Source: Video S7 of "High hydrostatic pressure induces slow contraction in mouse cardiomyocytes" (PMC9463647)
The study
The authors isolate ventricular cardiomyocytes from adult male C57BL/6J mice, place them in a pressure chamber on a microscope, and examine how megapascal-level hydrostatic pressure affects cell shape, sarcomere length and intracellular calcium.

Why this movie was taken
It belongs to the calcium imaging part and serves as a check on what the dye imaging can detect in this set-up. Live cells loaded with Cal-520 AM (calcium indicator; shown in grayscale, brighter when calcium rises) are in normal Tyrode solution at 20 MPa, at room temperature (23–25°C). No electrical stimulation is mentioned. Single-panel fluorescence view with several cardiomyocytes. Pressure itself lowers Cal-520 brightness somewhat, and photobleaching can occur. Images were taken at 10 frames per second; the printed clock runs from 00:00 to 00:29 (read as min:s). When pressure was applied relative to the first frame is not stated. Scale bar 20 µm.

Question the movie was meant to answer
Does the calcium signal change over time in each of these cells under pressure, and if so, in which cells, where and how fast?

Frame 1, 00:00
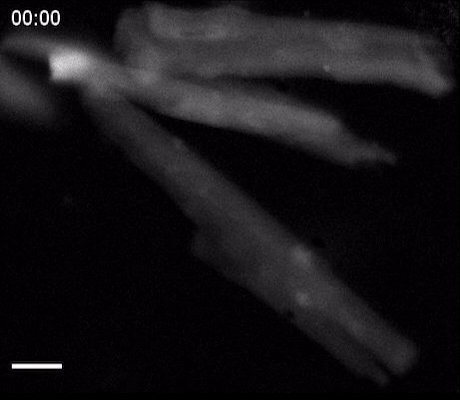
These are ventricular cardiomyocytes, each packed with sarcomeres and with sarcoplasmic reticulum that stores calcium. Normally an action potential opens L-type channels along the T-tubules, and the entering calcium triggers ryanodine receptors to release much more, almost synchronously along the cell. The myofilaments contract, then SERCA and the sodium–calcium exchanger remove the calcium. Without stimulation, a quiescent myocyte should stay low, but an overloaded store or leaky receptors can release locally, and the release can spread from site to site as a wave. The movie asks whether Cal-520 can detect such changes at 20 MPa.

Most cells here look like resting myocytes: they remain long rods rather than rounded, hypercontracted cells, and Cal-520 is dim and fairly even along them. The lower diagonal cell is dimmest, but differences between cells may reflect dye loading, thickness or focus as much as calcium. Its two small brighter spots are probably nuclei, since mouse myocytes are often binucleate.

The exception is the blunt shoulder of the middle myocyte, where Cal-520 is much brighter over roughly 15–20 µm and fades into the cell body. The shoulder is not the cell's very end: a narrow, dimmer projection appears to continue about 20 µm beyond it. This could be local calcium release, perhaps a wave already under way, or a damaged region with persistently high calcium; overlapping cells may add signal. One frame cannot separate these: a wave should move within a second or so.

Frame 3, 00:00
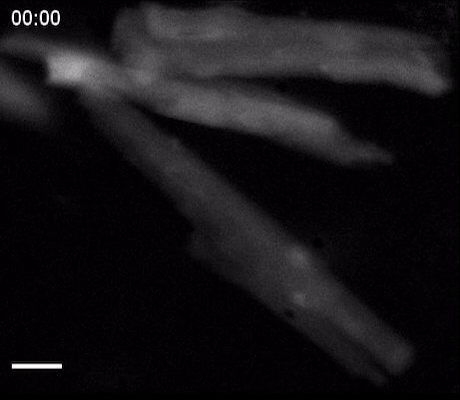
Calcium at the blunt end of the middle myocyte is already falling, so the bright zone is now better read as a release event in decline than as a damaged end with fixed high calcium. Cal-520 dims there over a few tenths of a second at most, while the neighbouring myocytes barely change, which bleaching or a pressure effect on the dye would not explain. A slight shift and loss of focus across the field may add a little to the dimming.

The extreme tip loses signal most, leaving the brightest part slightly further into the cell. Ryanodine receptors at the tip have probably closed, with SERCA and diffusion clearing calcium. Meanwhile, the inner edge of the bright zone has hardly advanced relative to the cell. Cardiac calcium waves typically travel roughly 100 µm/s, so this may be a release that is failing to spread, or a wave that has yet to show its course.

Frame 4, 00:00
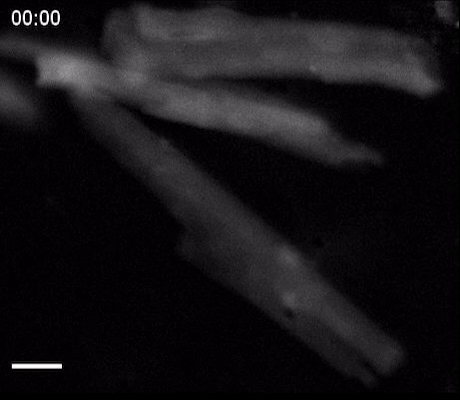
Calcium in the middle myocyte is still falling, and the edge of its blunt shoulder clears first. The brightest Cal-520 band therefore lies a micrometre or two farther in, but the peak also drops, and the cell more than about 16 µm from the edge hardly brightens. The inward shift is thus mostly a release clearing from its outer side. If ryanodine receptors were igniting fresh sites as strongly as behind them, the next stretch of cell should light up, and it does not. Diffusion of calcium and calcium-bound dye, or weak release at a few sites, could account for what little spreads, and the overlapping end of the diagonal myocyte blurs the edge.

The rest of this cell and its neighbours show no clear calcium change. All the cells move together by about 3–4 µm within one frame, so this is a field shift rather than contraction. The middle myocyte keeps its length, so any shortening near its end is too small to detect.

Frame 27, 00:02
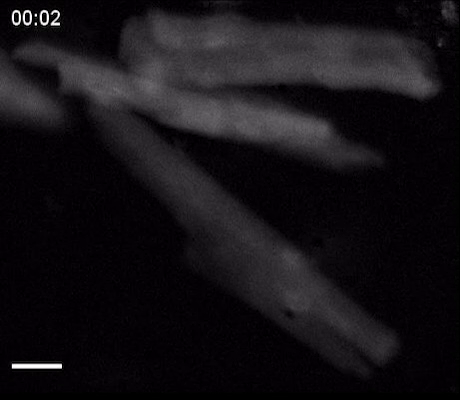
The calcium release at the blunt end has died away without becoming a wave that crosses the myocyte. Cal-520 falls there mostly within the first second, then slowly settles close to the level of the cell body. No bright band passes farther along, so the earlier inward shift was probably diffusion or a few release sites failing to ignite their neighbours. SERCA and the sodium–calcium exchanger have presumably cleared the rest, and a permanently leaking, damaged end is now unlikely.

Meanwhile the middle, upper and diagonal myocytes each look about 4–6% shorter. Their left ends move inward while their right ends stay nearly still or retract slightly, so the earlier reading of drift alone may no longer hold. Cal-520 does not rise in step with this. If the shortening is real, pressure may be acting on the myofilaments with little change in calcium. Tilt, field distortion or drift could mimic it, since the cell entering at the left also shifts rightward, which its own shortening would not explain.

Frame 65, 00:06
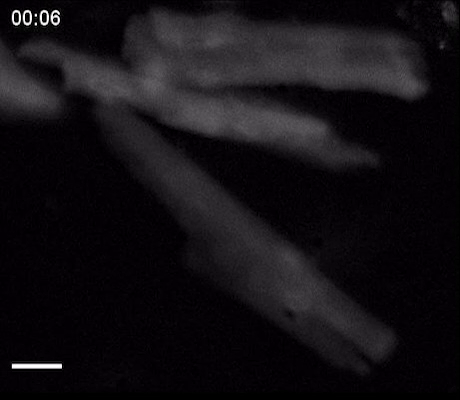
The myocyte at the left edge of the field fires its own large calcium release and recovers within this interval. Cal-520 first brightens at about 4.0 s as a spot some 11–12 µm inside the visible tip. Within 0.3 s the rise reaches the tip, while the peak travels the other way, toward the hidden cell body, at roughly 50 µm/s. The tip then clears first, and the last brightness leaves at the field edge by about 5.5 s. That order fits a spontaneous wave starting at a focus near this end, where ryanodine receptors probably ignited their neighbours in both directions. The tip pulls in about 2 µm and partly returns, as expected if the myofilaments respond. The fast fall suggests that SERCA still refills the store at 20 MPa.

The other cells show no rise with it, even the middle myocyte's adjacent end, so the event is cell-specific rather than a dye or illumination change. Shortly before, at 3.5–3.9 s, a small Cal-520 brightening at the right corner of the upper myocyte shifts about 8 µm inward and fades, probably a local release that failed to spread.

The upper myocyte shortens by another 4–5%, mainly at its right end, while the diagonal cell's nuclei and lower end nearly stay put. This favours real shortening over drift. The small release may have helped at that end, but most of the cell shows no calcium rise.

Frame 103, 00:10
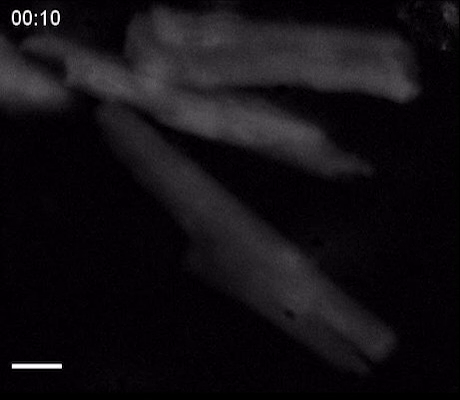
No myocyte carries a wave through this interval, but one small local calcium release appears. At about 9.4 s a spot only a few micrometres wide near the left end of the upper myocyte brightens by about 30% in 0.2 s and fades over roughly 0.4 s without spreading. A cluster of ryanodine receptors there probably opened but failed to ignite its neighbours. The middle myocyte lies close to this end, so the source cell is not certain. The left-edge cell, now recovered, does not fire again, so its store and receptors have probably not reached the threshold for another wave, although its hidden body could have smaller local releases.

The upper myocyte meanwhile keeps shortening slowly, by another 3% or so, mostly because its right end retracts 3–4 µm while its left end hardly moves. The diagonal cell's nuclei and lower end stay in place, so field drift cannot explain this. Such gradual shortening without a sustained calcium rise fits a pressure effect on the myofilaments, perhaps more cross-bridge attachment, but tilt out of focus or a rise too small for the dye remains possible.

The middle myocyte mainly pivots by about 2° and shortens only slightly, so its displaced tip is weak evidence for contraction.

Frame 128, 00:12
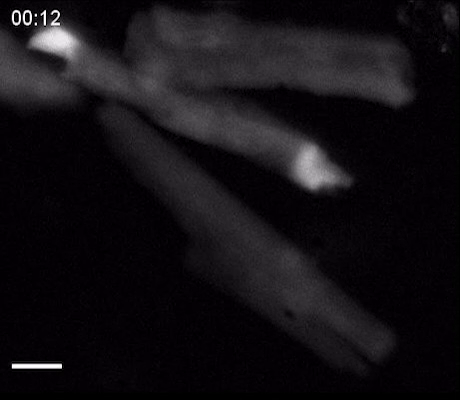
The middle myocyte fires calcium releases from both extreme ends after about 10 s without a wave. Cal-520 stays at baseline until roughly 12.0 s, then the tapered tip lights up. By 12.7 s the bright zone's inner edge has moved in at roughly 40 µm/s, part of it carried by the tip's own retraction, and it spans the cell's width while the tip begins to dim. That order fits a regenerative wave: ryanodine receptors probably ignite successive release sites while SERCA and diffusion begin clearing behind. About 0.4 s after the first, a second release starts at the far tip of the narrow projection beyond the blunt shoulder and spreads toward the shoulder at about 50 µm/s. The cell between stays dim, so this is a second origin, consistent with a store reloaded close to threshold.

The tapered tip pulls in 7–9 µm as calcium rises, showing that the myofilaments still contract at 20 MPa. The neighbours show no calcium rise, but the left-edge cell's tip and the upper cell's right end shift at about the same time. Mechanical tugging between touching cells is therefore likely, so some of the slow “shortening” noted earlier may be passive.

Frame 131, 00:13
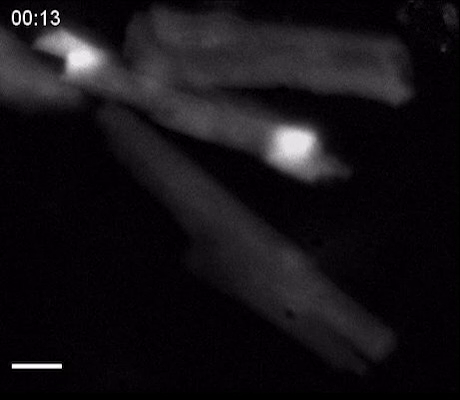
The middle myocyte now carries two regenerative calcium waves travelling toward each other, which supports two separate origins at its ends. The second wave passes from the narrow projection into the blunt shoulder, showing that the projection probably belongs to this cell, and the projection dims behind it. In about 0.3 s each front advances roughly 10–11 µm inward, at about 35 µm/s, while the stretch of cell between them stays dim. Diffusion alone should flatten and fade the signal, but Cal-520 brightens at the wave from the tapered tip as it enters the cell body and stays intense at the other. Fresh ryanodine receptor clusters are therefore probably adding calcium at each step, although a thicker cell body would also look brighter. Behind both fronts SERCA and diffusion lower calcium within tenths of a second.

This differs from the opening release, which died near the same shoulder; the store may now be fuller. The tapered tip shifts another 3–4 µm, mostly sideways, consistent with uneven local contraction or pivoting. The neighbours show no calcium rise, so the waves remain within this cell.

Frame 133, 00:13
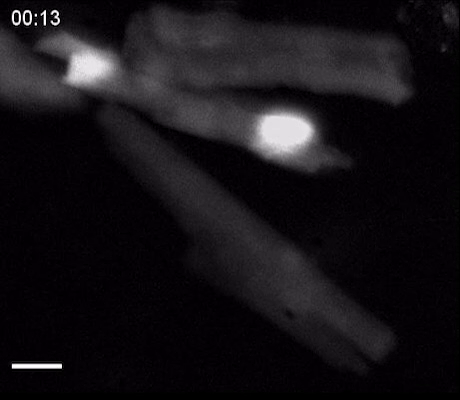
Both calcium waves in the middle myocyte keep regenerating as they move inward. Over about 0.2 s each front advances roughly 5–6 µm, or 25–30 µm/s, close to the earlier speed. Some 55–60 µm of dim cell still separates them, so they could meet in about a second if neither fails.

The wave from the tapered end is strengthening: its bright core lengthens because the front advances while the rear barely follows. More release sites are probably open at once than SERCA can offset, although saturation of the signal hides the true peak. At the blunt end, the wave now fills more of the cell's width as the extreme tip dims behind it.

The tapered end also swings about 4 µm toward the upper myocyte, and Cal-520 is brightest along that same side. Uneven release may be contracting that side more and bending the cell, though a loosely attached end could simply pivot. The neighbours show no calcium rise.

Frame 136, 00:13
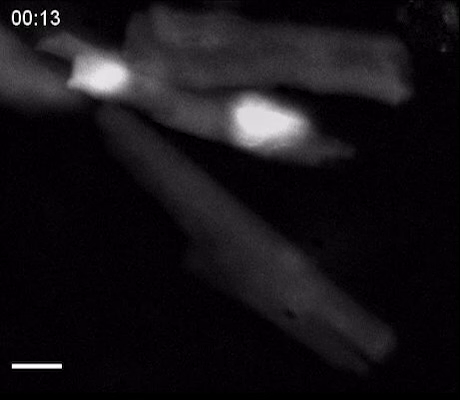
Both calcium waves in the middle myocyte are still regenerating, at similar speeds. Over about 0.3 s the wave from the tapered end advances 9–10 µm, roughly 30 µm/s as before, while the one from the blunt end covers 7–8 µm, about 25 µm/s. Such a small lag could mean release sites with slightly less calcium or less excitable ryanodine receptors on that side, though overlap with the upper cell blurs its front. About 45 µm of dim cell remains between them.

Behind the tapered-end front, Cal-520's bright core now narrows to a wedge, fading first along its lower side. SERCA and diffusion are therefore probably catching up with release, but unevenly across the cell.

The tapered end swings another 4–5 µm toward the upper myocyte without retracting further, so bending or pivoting now outweighs shortening there. The blunt end draws in only 1–2 µm. No neighbour shows a calcium rise.

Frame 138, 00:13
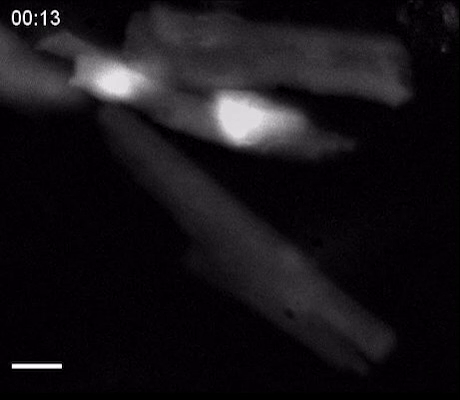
The two calcium waves in the middle myocyte are still closing on each other. Over about 0.2 s, the wave from the tapered end advances 7–8 µm, 35–40 µm/s, with a steep, bright front across the cell's width. Its ryanodine receptors are therefore probably still recruiting each next row of release sites reliably. Behind it, Cal-520's brightest core recedes roughly 10 µm, so SERCA and diffusion now clear calcium over a longer stretch than release is adding, and the wave shortens into a travelling band.

The wave from the blunt end advances 4–8 µm depending on the brightness level followed: its outer, dimmer edge keeps pace with the other wave while its brightest core lags. Release is probably still recruiting new sites there. The shallower front may mean a lower peak, or that the cell passes beneath the end of the upper myocyte and blurs. About 30 µm of dimmer cell separates the waves.

The tapered end swings only another 2–3 µm. The neighbours show no calcium rise of their own; the faint brightening beside the waves is probably out-of-focus glow or overlapping cell.

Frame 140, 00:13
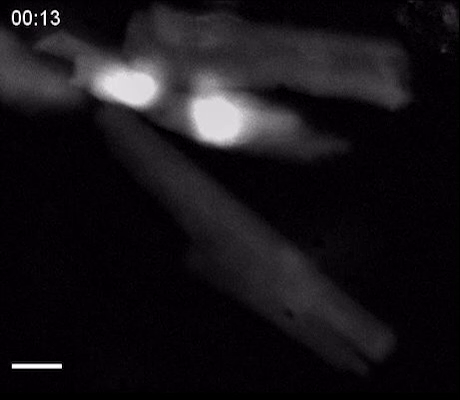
The wave from the blunt end of the middle myocyte keeps advancing and now brightens. In about 0.2 s its saturated Cal-520 core lengthens, its inner edge steepens, and its front gains 5–9 µm depending on the brightness level followed. Averaged over the last 0.4 s the advance is close to 33 µm/s at every level, so the wave has probably kept a steady pace while its peak recovered. Fuller stores or a thicker part of the cell could explain the brightening.

The opposing wave gains about 9 µm (around 45 µm/s), some of it from the cell's own inward shift. Its rear follows almost as fast, so it keeps its roughly 20 µm length as release ahead and clearance behind stay nearly matched. Only about 13 µm of dimmer cell now separates the waves.

A faint patch beside this wave, toward the upper myocyte, travels with it. Because it lies on one side only, an overlapping part of the middle cell now seems as likely as glow; a local response in the upper myocyte remains possible.

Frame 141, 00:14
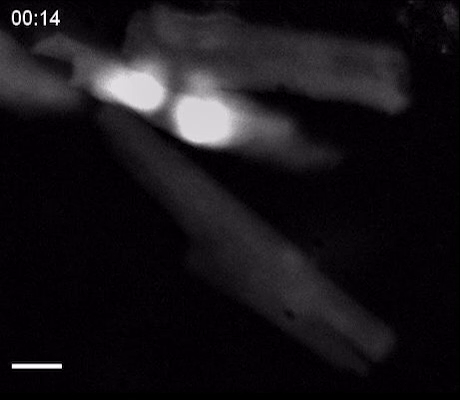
The two calcium waves in the middle myocyte have almost met, and both are still regenerating. In about 0.1 s the dim gap between their bright Cal-520 fronts shrinks from roughly 13 to 4 µm. The wave from the tapered end advances 5–6 µm, its fastest step so far, although the cell's own inward shift carries part of it, while the one from the blunt end advances 3–4 µm, about 35 µm/s as before. The final approach may also be helped by calcium and glow from the two waves overlapping in the narrow gap. If they collide, each should run into depleted stores and refractory ryanodine receptors, which normally extinguishes both.

The tapered end, already dimmer, draws in and swings back away from the upper myocyte, about 5 µm in all. Contraction moving with the wave probably pulls this end passively while its own myofilaments relax.

A faint patch now flanks both waves on the upper-myocyte side, favouring overlapping middle cell or glow over a response in the neighbour; no other myocyte shows a calcium rise.

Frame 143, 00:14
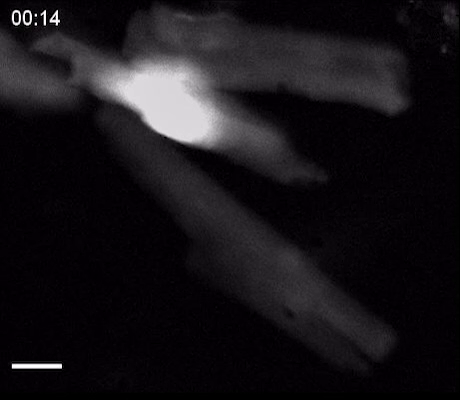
The two calcium waves in the middle myocyte have collided and are now probably annihilating. The last dim strip between them fills within about 0.1 s, leaving one saturated Cal-520 zone that shrinks from both rears, its outer span falling from about 53 to 39 µm in 0.2 s. Neither front emerges on the far side. Each has probably reached sites where ryanodine receptors are refractory and stores depleted, so SERCA and diffusion now outpace release, although contraction and cell movement account for some of the narrowing.

The tapered tip moves about 11 µm, mostly away from the upper myocyte and partly inward, while its own calcium keeps falling. The contracting middle is therefore probably pulling and bending this relaxing end. The bright zone also bulges sideways, perhaps as shortening sarcomeres thicken the cell.

The two side patches fuse as the waves do while the rest of the upper myocyte stays dim, further favouring overlap or glow over its own response.

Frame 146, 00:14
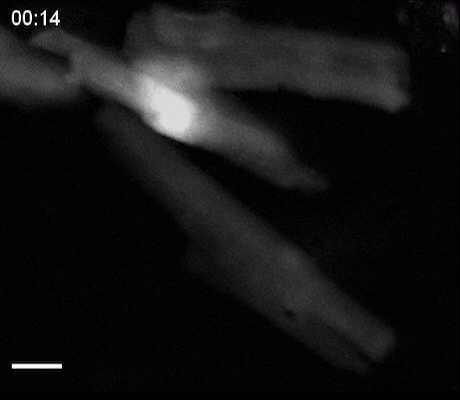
The collision has extinguished both calcium waves in the middle myocyte, and removal now dominates. No new front emerges toward either end, and Cal-520's saturated zone shrinks from about 39 to 24 µm in 0.3 s. The two ends move little, so this narrowing now reflects falling calcium more than contraction, supporting annihilation. The ryanodine receptors and stores behind each front are probably still too refractory or depleted to fire again, leaving SERCA, helped by the sodium–calcium exchanger and diffusion, to clear the pulse.

Clearance is uneven: the blunt-end side of the bright zone retreats somewhat more than the tapered side, and a dimmer notch opens along its lower edge. Local differences in release timing or calcium uptake could explain this, and so could cell thickness.

The tapered tip swings only another 2–3 µm away from the upper myocyte, probably as tension eases. The side patch fades with the core while the rest of the upper myocyte stays dim, again favouring overlap or glow. No neighbour shows a calcium rise.

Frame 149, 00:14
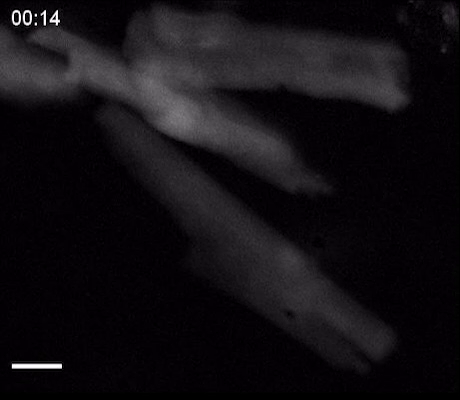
Calcium in the middle myocyte is now being cleared from the collision site, and the cell is beginning to relax. The Cal-520 core drops below saturation within about 0.1 s, then dims much further over the next 0.2 s, leaving only a modest bright patch. That patch stays where the fronts met and sends out no new front, so the ryanodine receptors there have probably closed and stores on either side still cannot support another wave. The cell body on both sides hardly brightens, so SERCA, with smaller help from the sodium–calcium exchanger, probably removes more of this calcium than diffusion carries away. This suggests uptake remains brisk at 20 MPa.

The tapered tip moves out 3–4 µm, largely along the cell's axis, while the blunt end shifts only about 1–2 µm. This looks like re-lengthening as calcium leaves troponin and cross-bridges detach, although some pivoting continues. The side patch fades in step with the core, and no neighbour shows a calcium rise.

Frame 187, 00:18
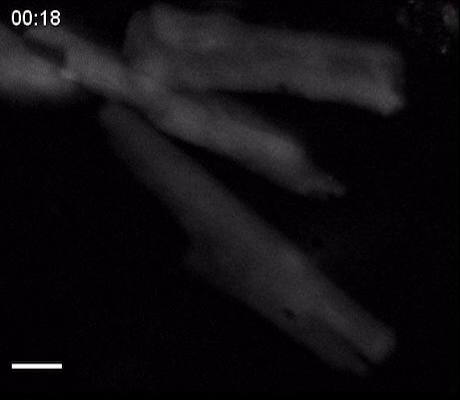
The middle myocyte completes its calcium recovery and relaxes. Cal-520 at the collision site falls almost to the level of the surrounding cell within about 0.6 s and then stays flat, so SERCA and the sodium–calcium exchanger have probably restored resting calcium. No new wave starts in the following 3–4 s, as expected if the store must refill and the ryanodine receptors regain excitability.

Smaller releases do occur. At about 17.1–17.5 s a patch near the visible tip of the left-edge cell brightens by nearly 20% and fades where it began, and at 17.7 s a spot flickers at the middle cell's tapered tip. A brief spot also appears near the left end of the upper myocyte at about 16.2 s. Receptor clusters there probably open without igniting their neighbours.

Lengthening follows the wave closely: the tapered tip moves out about 3 µm during the first fall, then another 2 µm or so by roughly 16–17 s, and holds. The blunt end also moves outward by about 2 µm, which supports true relaxation over pivoting alone. The myofilaments can therefore still release their grip at 20 MPa.

The upper myocyte's right end retracts another 2 µm or so, continuing after the middle cell settles and without a sustained calcium rise. Tugging is thus unlikely to explain all of its shortening, though tilt remains possible. The diagonal cell shows no clear calcium event.

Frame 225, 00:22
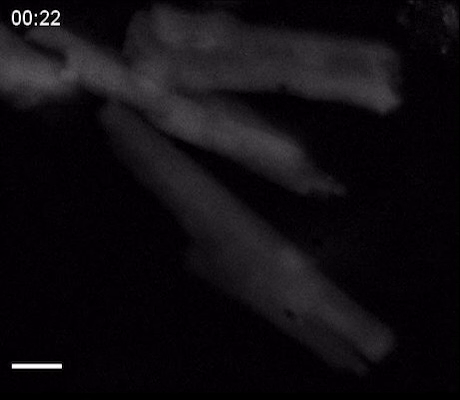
All the myocytes are close to quiet in calcium terms through this interval. Cal-520 remains near baseline along each cell, with no clear local flash or moving front. The middle myocyte has now gone about 7 s since its waves were cleared, and its tapered tip holds its relaxed position. Its store is probably still refilling, or its ryanodine receptors are below the threshold for another wave. The opening release and the paired waves were about 12 s apart, so continued silence is not surprising. The left-edge cell's visible end has not fired another wave since about 5 s.

The upper myocyte's right end retracts only another 1–2 µm while its left end barely moves, so its slow shortening continues without a detectable calcium rise. The left-edge cell's lower border gradually bulges outward by a few micrometres, also without brightening. That could be slow thickening or rolling of the cell, but fine detail softens at the middle cell's tip, so a small focus change may contribute to both.

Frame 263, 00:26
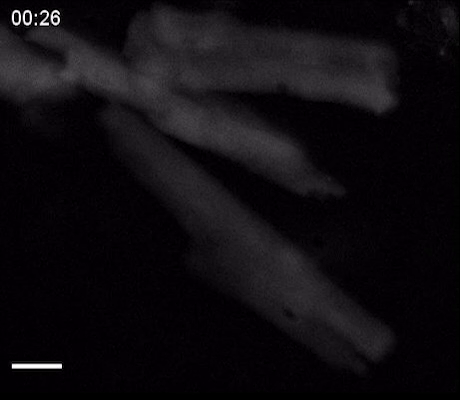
No wave crosses any myocyte, but the upper one shows a clear local calcium release. At about 25.0 s two small spots near its left end, roughly 20 µm apart, brighten in the same 0.2 s; the outer one rises by nearly half, and both fade over about 0.5 s without spreading. The outer spot did not brighten when the middle cell's waves passed, so it probably lies in the upper myocyte itself. The inner spot overlaps the middle cell and could belong to either. Small groups of ryanodine receptors can therefore open here without igniting a wave. Elsewhere Cal-520 shows only a slight shared dimming, which fits bleaching.

The middle myocyte has now gone about 14 s since its paired waves began, longer than the roughly 12 s between its first release and those waves. Its firing is therefore irregular rather than paced, as expected if each wave depends on chance receptor openings in a refilling store. Its tapered tip stays extended.

The bulge below the left-edge cell fades within about two seconds, leaving a much fainter patch several micrometres farther out while the cell's own border looks narrower. My earlier reading of slow thickening is thus less likely; a dye-containing membrane bleb or out-of-focus material moving away fits better.

The upper myocyte's right end retracts another micrometre or so while its left end barely moves, at an unchanged pace despite the brief release at the other end.

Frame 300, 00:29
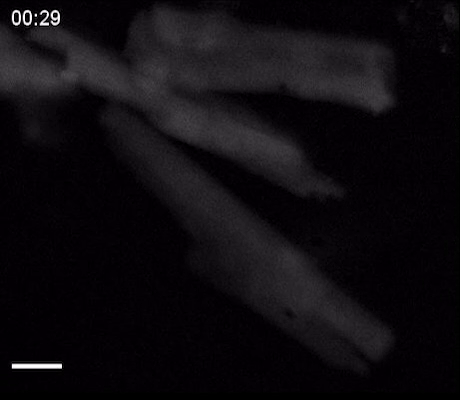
The myocytes end the movie without another wave. One more brief local release appears near the left end of the upper myocyte at about 28.1 s: Cal-520 rises there by about 30% and is almost back within 0.2–0.3 s. It lies where the spot at about 9.4 s appeared, so a leaky group of ryanodine receptors may be firing repeatedly, though the nearby middle cell could contribute. A fainter spot at the diagonal cell's lower end, at about 27.6 s, is near the detection limit. The middle myocyte has been silent for about 17 s since its paired waves began, and its tapered tip stays extended. The left-edge cell's visible end has had no wave for over 20 s.

The upper myocyte's right end retracts another micrometre or so, only slightly slower than before, so its slow shortening has not clearly stopped. The faint patch below the left-edge cell drifts several micrometres farther out, favouring a bleb or loose material over a calcium event.

Across the movie, large releases occurred in two cells, the middle and left-edge myocytes, and small local ones occurred near the upper myocyte's ends. Cal-520 can therefore report both waves and local releases at 20 MPa, but smaller or slow rises cannot be excluded. Without a matched recording at atmospheric pressure, pressure cannot be named as the trigger.

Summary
A resting cardiomyocyte keeps cytosolic calcium low by pumping it into the sarcoplasmic reticulum. If enough ryanodine receptors open spontaneously, release can spread from site to site as a wave, contracting sarcomeres as it passes.

At 20 MPa, the middle myocyte began with calcium already high at its blunt shoulder. That release faded within about a second without crossing the cell. At 4.0 s the left-edge myocyte fired from a focus just inside its visible tip; the wave ran away toward the hidden body and was nearly cleared by 5.5 s.

At about 12.0 s a wave started at the middle myocyte's tapered tip, and about 0.4 s later another started at the tip of the narrow projection beyond its blunt shoulder. They travelled inward through 13 s, met at about 14 s nearer the blunt end, and extinguished each other, probably on refractory receptors and depleted stores. The tapered tip retracted during the waves and moved out again as calcium fell, returning only partway to its 10-s position. SERCA and the sodium–calcium exchanger probably did the clearing.

No further wave appeared by 29 s, but small local releases flickered near the upper myocyte's ends and once at the left-edge cell's tip. The upper, middle and diagonal myocytes ended shorter than they began.

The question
Partly answered. Calcium changes strongly in two of the four cells in view and locally in a third. In the middle myocyte, the 00:00 frame shows the opening release, the 00:13 frame shows two separate waves, and the 00:14 frame shows their fusion. The fronts moved mostly at 25–45 µm/s; the tapered-end wave stepped faster just before collision, partly carried by the cell's movement, and the signal was nearly cleared within a second of collision. The left-edge cell peaked within about 0.4 s of onset and fell mostly in the next 0.6 s. Near the left end of the upper cell, spots a few micrometres wide rose by about 30–50% and faded within half a second, at about 9.4, 25.0 and 28.1 s; only the outer spot at 25.0 s is clear of the middle cell. The diagonal cell shows no clear release. Dye saturation, overlap, hidden cell parts and a slow baseline loss of roughly 25–40% limit detection of small, slow rises. Without a matched atmospheric-pressure recording, the movie cannot assign cause to pressure.

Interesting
1. Shortening without a sustained calcium rise. Between 0 and 29 s the upper myocyte shortens by about 20% and the diagonal one by roughly 10%; the only visible rises are brief and local. A companion Cal-520 recording from this study shows a myocyte shortening about 13% while its signal falls slightly. In skeletal muscle, pressure leaves resting force unchanged up to 10 MPa but raises force in submaximal activation (PMC10003533), so pressure might promote cross-bridge attachment on partly activated filaments. Confidence is moderate to high that shortening is real, low on mechanism, since tilt and a small calcium rise remain possible. Test with sarcomere imaging, a ratiometric indicator and a myosin inhibitor such as blebbistatin or mavacamten.

2. Waves from both extreme ends 0.4 s apart. The tips may have leakier receptors or fuller stores, or a small membrane depolarisation or tug from the first contraction may have triggered the second. Confidence is high for two visible origins, low for a shared trigger. Test with faster confocal imaging, a voltage dye and repeated trials.

3. Slow waves, and releases that fail to spread. The middle cell's fronts were slower than the 50–100 µm/s reported for isolated myocytes (PMC13754233), the opening release died locally, and small releases recurred near the upper cell's left end without a wave. Store filling, room temperature or pressure could each limit spread. Confidence is moderate for speed and for the local releases, low for cause. Test by measuring caffeine-releasable calcium, local release rate and wave speed in the same cells at 0.1 and 20 MPa.

